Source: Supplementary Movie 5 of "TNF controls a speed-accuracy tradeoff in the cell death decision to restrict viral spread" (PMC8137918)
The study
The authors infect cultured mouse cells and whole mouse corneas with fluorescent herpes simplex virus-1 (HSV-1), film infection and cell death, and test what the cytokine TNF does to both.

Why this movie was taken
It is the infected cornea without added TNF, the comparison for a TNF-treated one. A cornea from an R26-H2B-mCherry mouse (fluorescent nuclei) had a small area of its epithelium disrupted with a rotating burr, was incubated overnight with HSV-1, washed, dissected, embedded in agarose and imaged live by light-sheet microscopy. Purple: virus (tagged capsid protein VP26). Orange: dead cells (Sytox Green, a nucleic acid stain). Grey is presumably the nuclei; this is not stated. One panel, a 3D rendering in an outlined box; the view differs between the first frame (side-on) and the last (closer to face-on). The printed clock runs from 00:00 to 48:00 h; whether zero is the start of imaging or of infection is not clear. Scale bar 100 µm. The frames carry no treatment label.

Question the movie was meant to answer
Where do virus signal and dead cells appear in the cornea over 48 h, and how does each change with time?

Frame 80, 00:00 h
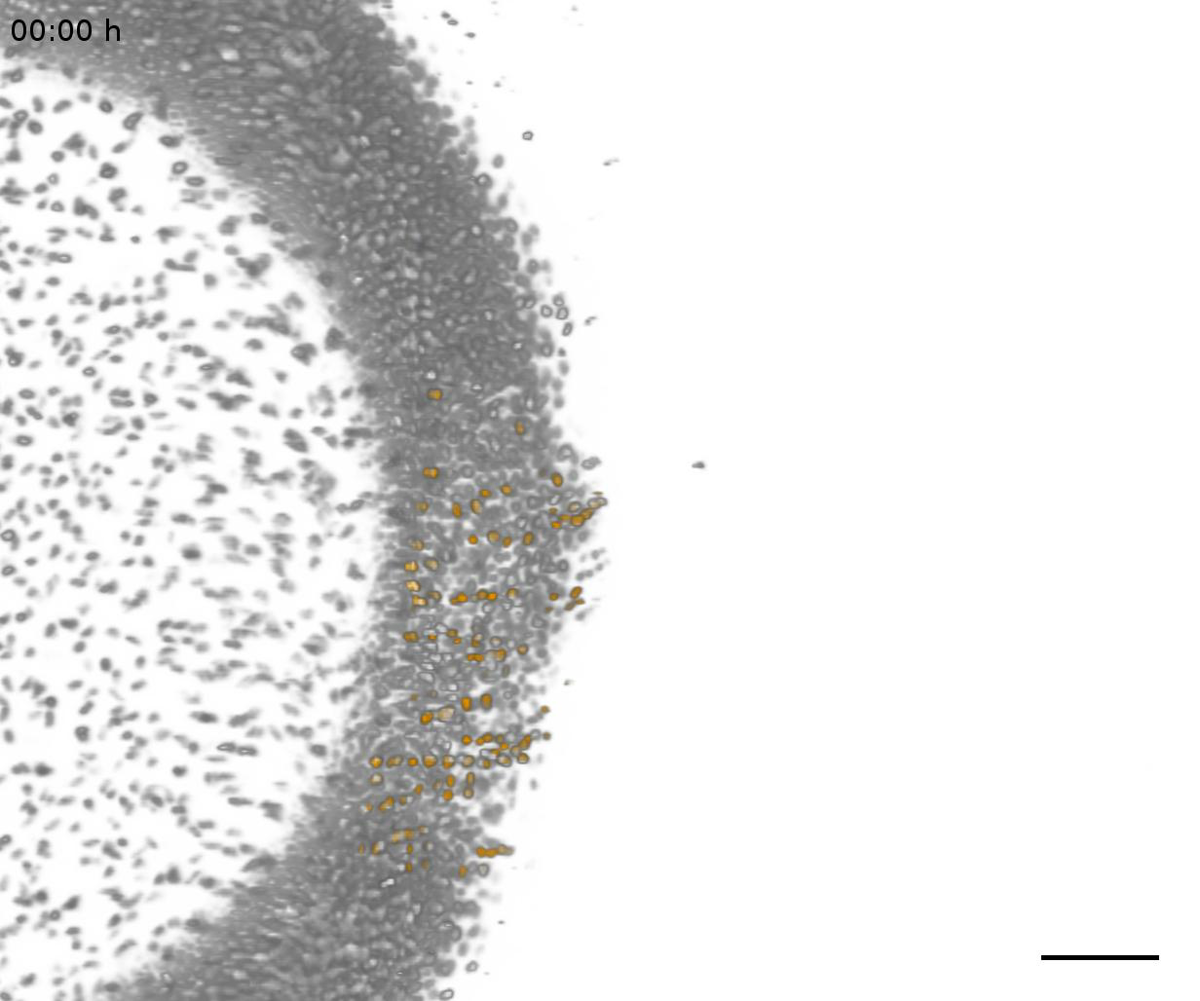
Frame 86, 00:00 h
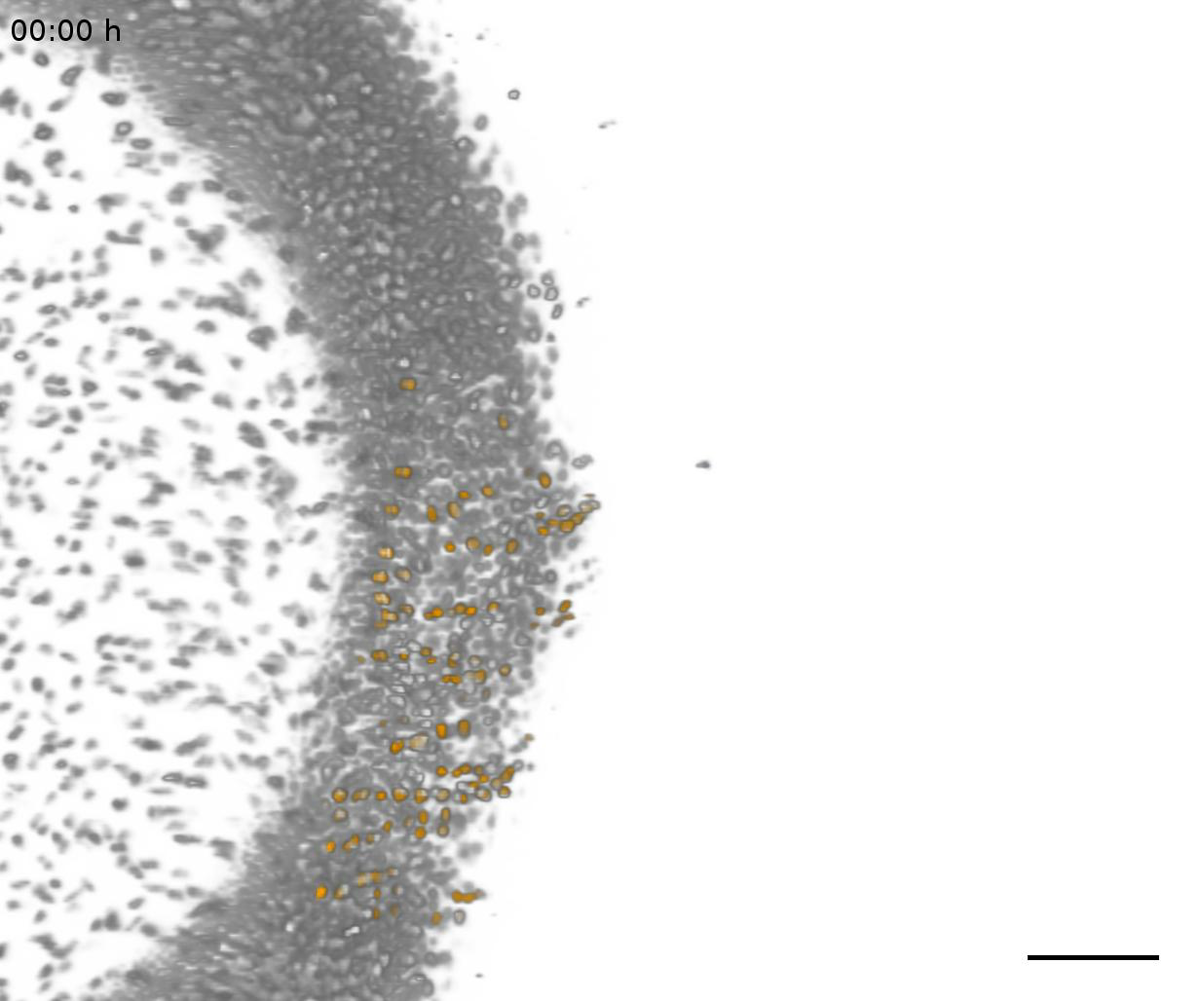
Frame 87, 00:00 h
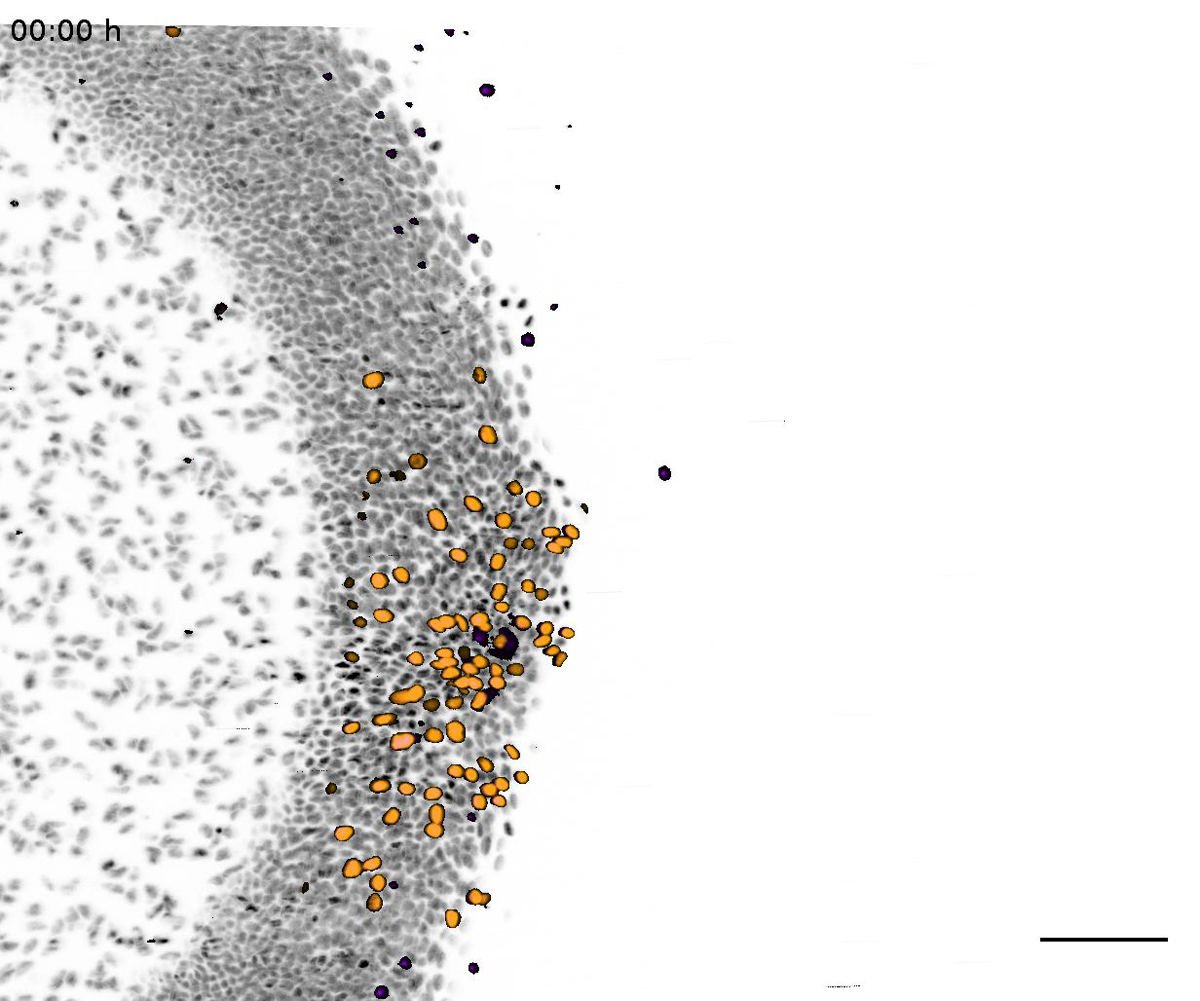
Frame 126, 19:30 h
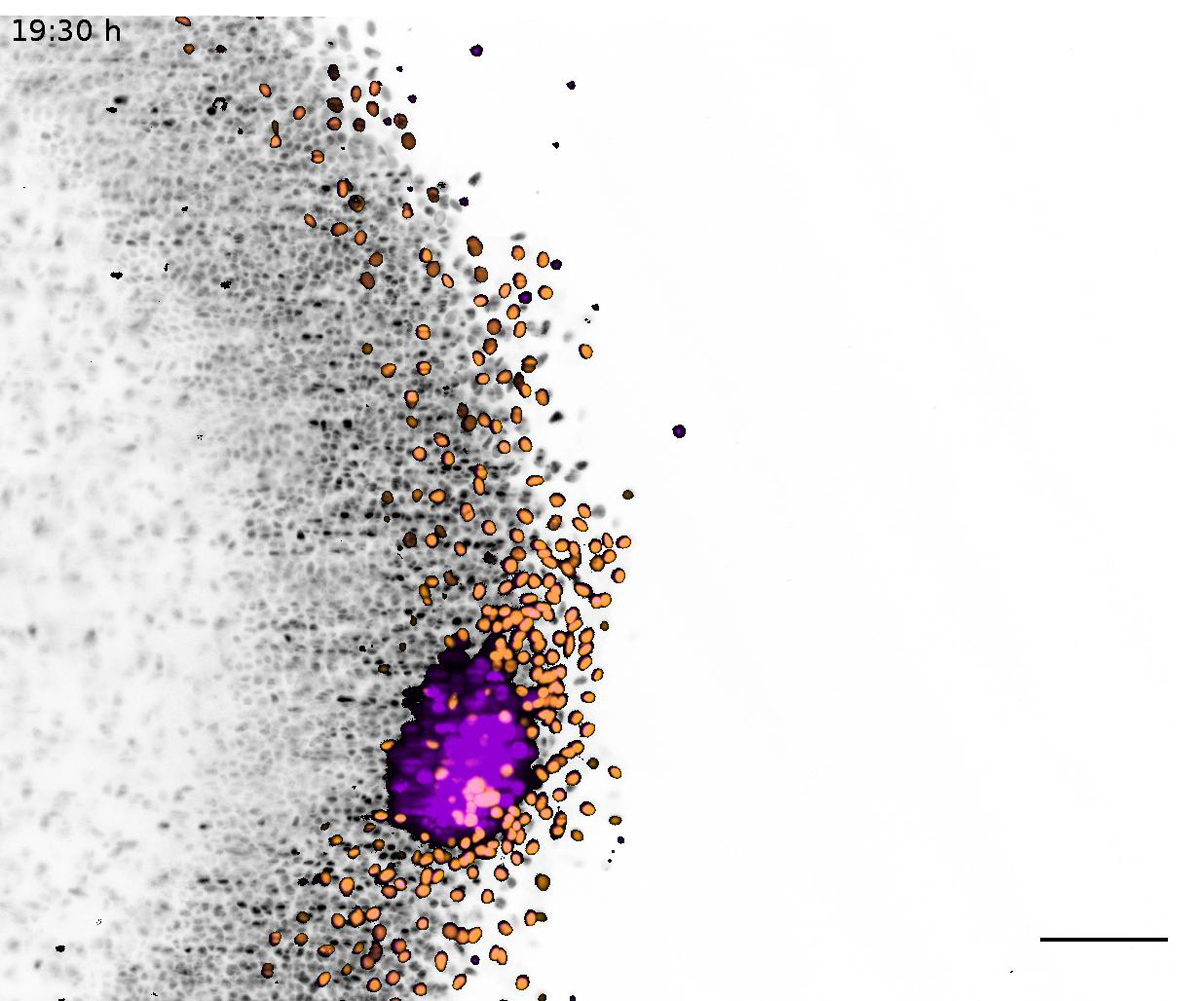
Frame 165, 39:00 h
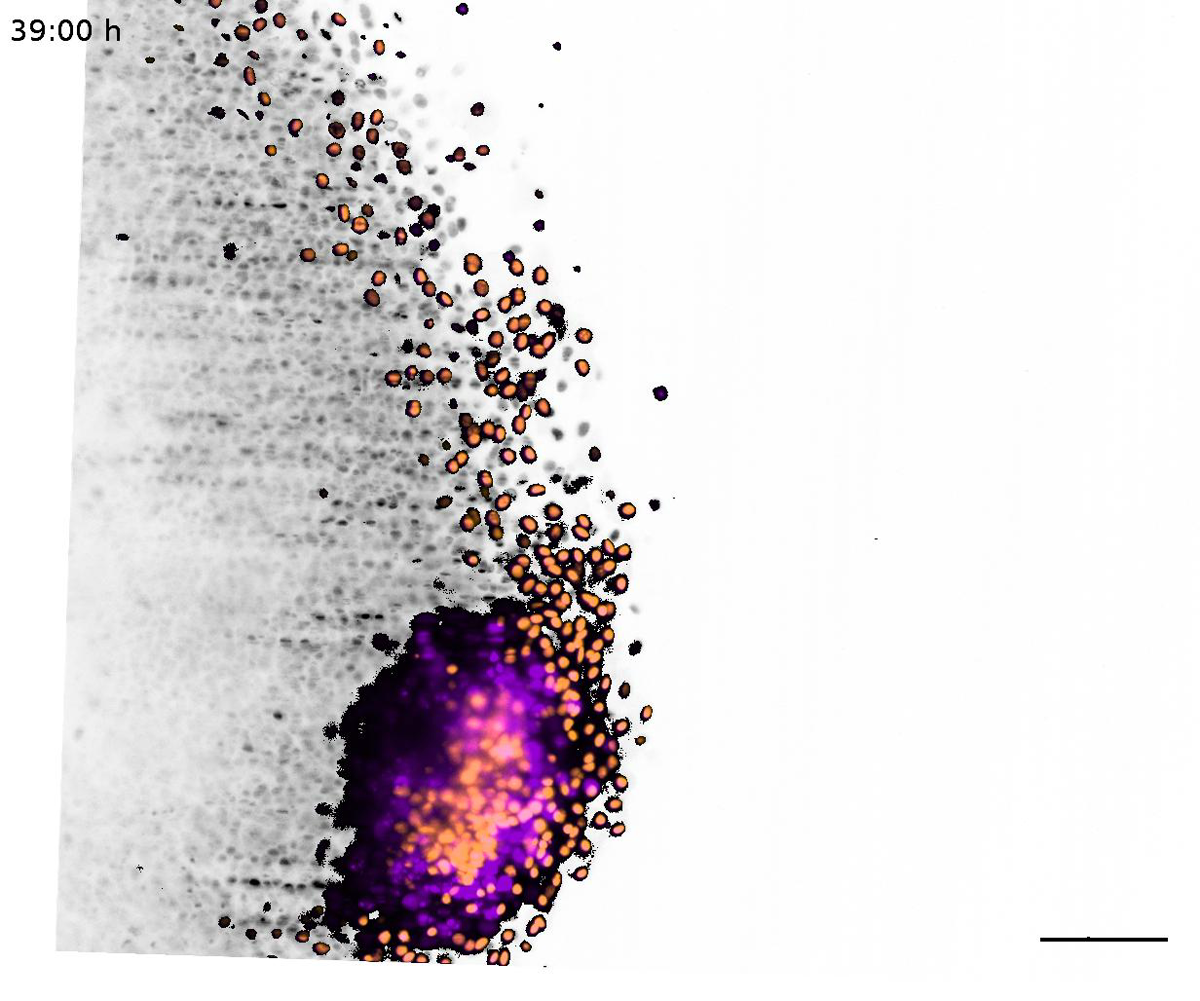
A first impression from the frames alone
Infected core stays almost Sytox-free for hours while VP26-negative neighbours die all around it. At 10:00 and 14:30 h many Sytox-positive cells without strong VP26 surround the focus, but the strongly VP26-positive core contains hardly any. Overlap appears only later and fills the core by about 27 h. If VP26 production simply added to the local stress, the core should be at least as Sytox-rich as its surroundings. HSV-1 is known to encode inhibitors of cell death, so infected cells may be held alive while bystanders die from injury or from signals. Alternatively, the virus may have filled a pocket that the early injury had spared, or strong VP26 signal may mask weak Sytox in the display.

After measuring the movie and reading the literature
Dead-cell marks vanish as virus signal arrives
In one mouse cornea the bright viral patch shows almost no dead-cell stain for several hours, but ten of ten dead nuclei tracked into that patch had dropped out of view as the virus signal arrived, so the movie cannot show that infection kept cells alive.

What could not be tested comes first. Whether infected cells were protected needs unrendered stacks, death rates by VP26 status, and viruses lacking death suppressors. None is available. Everything below is one focus in one cornea.

The first reader saw a virus-bright focus nearly free of dead-cell stain, ringed by dead cells that looked uninfected. From about 8 to 15 h that is what the screen shows: at 10 h the focus holds one Sytox nucleus (2.3 per 10^4 square microns) against 33 in the surrounding 25 um; at 14.5 h, three (4.8) against 35. By 26.5 h it reaches 23, near the 27 around it. At 5.5 h, the claimed start, several orange nuclei are still visible. Saturation does not hide orange by colour.

History changes the meaning. Tissue later covered by the focus was about as rich in Sytox as its surroundings: 30-42 per 10^4 square microns at 1.5-4.5 h (9-12 nuclei). As VP26 arrived this fell to 6 by 8.5 h, while the shell stayed near 40. None of ten engulfed nuclei was visible at 10 h, against 51 of 62 at 25-75 um; close to the focus 19 of 34 remained, so loss was raised there too. Most faded over one to three hours. Dead cells do not recover, so an empty-looking core is not evidence of survival. Sideways pushing is small: neighbour spacing barely changed, with a 2.9 um outward shift. I infer that opaque virus signal in the clipped rendering, or cells growing across the section, removed them from view. Real loss of dye is possible; old positions did not light up again more than chance could explain at n=10. Against total masking, some pink nuclei do show inside the focus.

The bystander half is weak. Most surrounding Sytox was present by about 4 h in burr-injured tissue; later gains are offset by losses. These cells are not clearly virus-negative: their virus-channel signal about doubles by 10-14 h even far away, and Fig. 5B shows such cells black to purple. Bleed-through, scaling or weak infection could each do this.

What remains is ordinary: VP26-bright cells probably take hours to admit Sytox. The source paper, the nearest I opened, times that delay in fibroblasts and reports about half of infected corneal cells dead at 48 hpi. HSV-1 death suppressors are well known, but in mouse cells ICP6 can drive necroptosis. The TNF movie's small patches vary from 0 to 51% Sytox and are no replicate.

Verdict: Sytox-poor focus confirmed as displayed; protection and bystander killing not supported.

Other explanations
(a) Virus protects infected cells while bystanders die: about 12%. For: 1-3 Sytox nuclei in the focus at 8.5-14.5 h; HSV-1 encodes death suppressors. Against: protection cannot make 10/10 dead nuclei disappear; most neighbour death precedes bright VP26; neighbours carry some virus-channel signal. Untested: no mutant or inhibitor. (b) Pocket spared by injury: under 5%; footprint density was at or near that of the shell at 1.5-4.5 h (42, 31, 37, 30 against 33, 39, 43, 37; n = 9-12). (c) Dead nuclei really lose dye or DNA, or are extruded: about 15%; fits 0/10 and the lack of clear re-emergence (1/10 at 19.5 h, 4/10 at 22.5 h, 7/10 at 27.5 h against 0.17, 0.38, 0.54 at random); not separable from occlusion. (d) Saturation hiding Sytox by colour: excluded. (e) General section drift: real over 48 h but 51/62 nuclei at 25-75 um persist; a local tilt or bulge under the focus is not excluded. (f) Sideways pushing: at most small. Area ratio of neighbours 1.02 (0.91-1.14) and 1.01 (0.95-1.06) up to 10 h, though shell nuclei moved outward 2.9 um (n=14), and there is slight expansion later (1.05 and 1.06, intervals above 1), while focus radius grew 13.5 to 37.5 um by 10 h.

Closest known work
Nearest: PMC8137918 (source, opened). Same cornea and same lag between VP26 and Sytox; it leaves undescribed only the early Sytox-poor phase and the disappearance of earlier Sytox nuclei under the focus, the latter of untested cause. PMC9023794 (opened, passages): review of HSV-1 death suppressors (US3, ICP27, LAT, ICP6) and ocular disease; says ICP6 drives necroptosis in mouse cells, so protection in mouse cornea is not a simple prediction. PMC4859980 (opened, passages): same subject, species-specific effects of the viral R1 protein. PMC6570482 (opened, passages): single-cell HSV-1 imaging and sequencing, no spatial death map in those passages. PMC12068712 (opened; search for death terms gave no match): porcine cornea explant. PMC5309814 and PMC7375596 (abstract openings only): cultured whole corneas with HSV-1. I found no live record of a Sytox-poor core in a Sytox-rich surround; the searches were limited.

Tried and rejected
Colour saturation hiding Sytox: rejected by the green channel. Pocket spared by injury: rejected by back-mapping. Large sideways displacement before 10 h: rejected by an affine fit, small outward shift of 2.9 um remains. Re-emergence at old positions: inconclusive, n=10. Using the changed rendering at 48 h to test masking: view not comparable in depth. Focus masks after about 39 h break up and were not used; early masks omit edge nuclei, so 5.5 h counts are unreliable. Papers opened for rendering and explant details gave no matching passages.

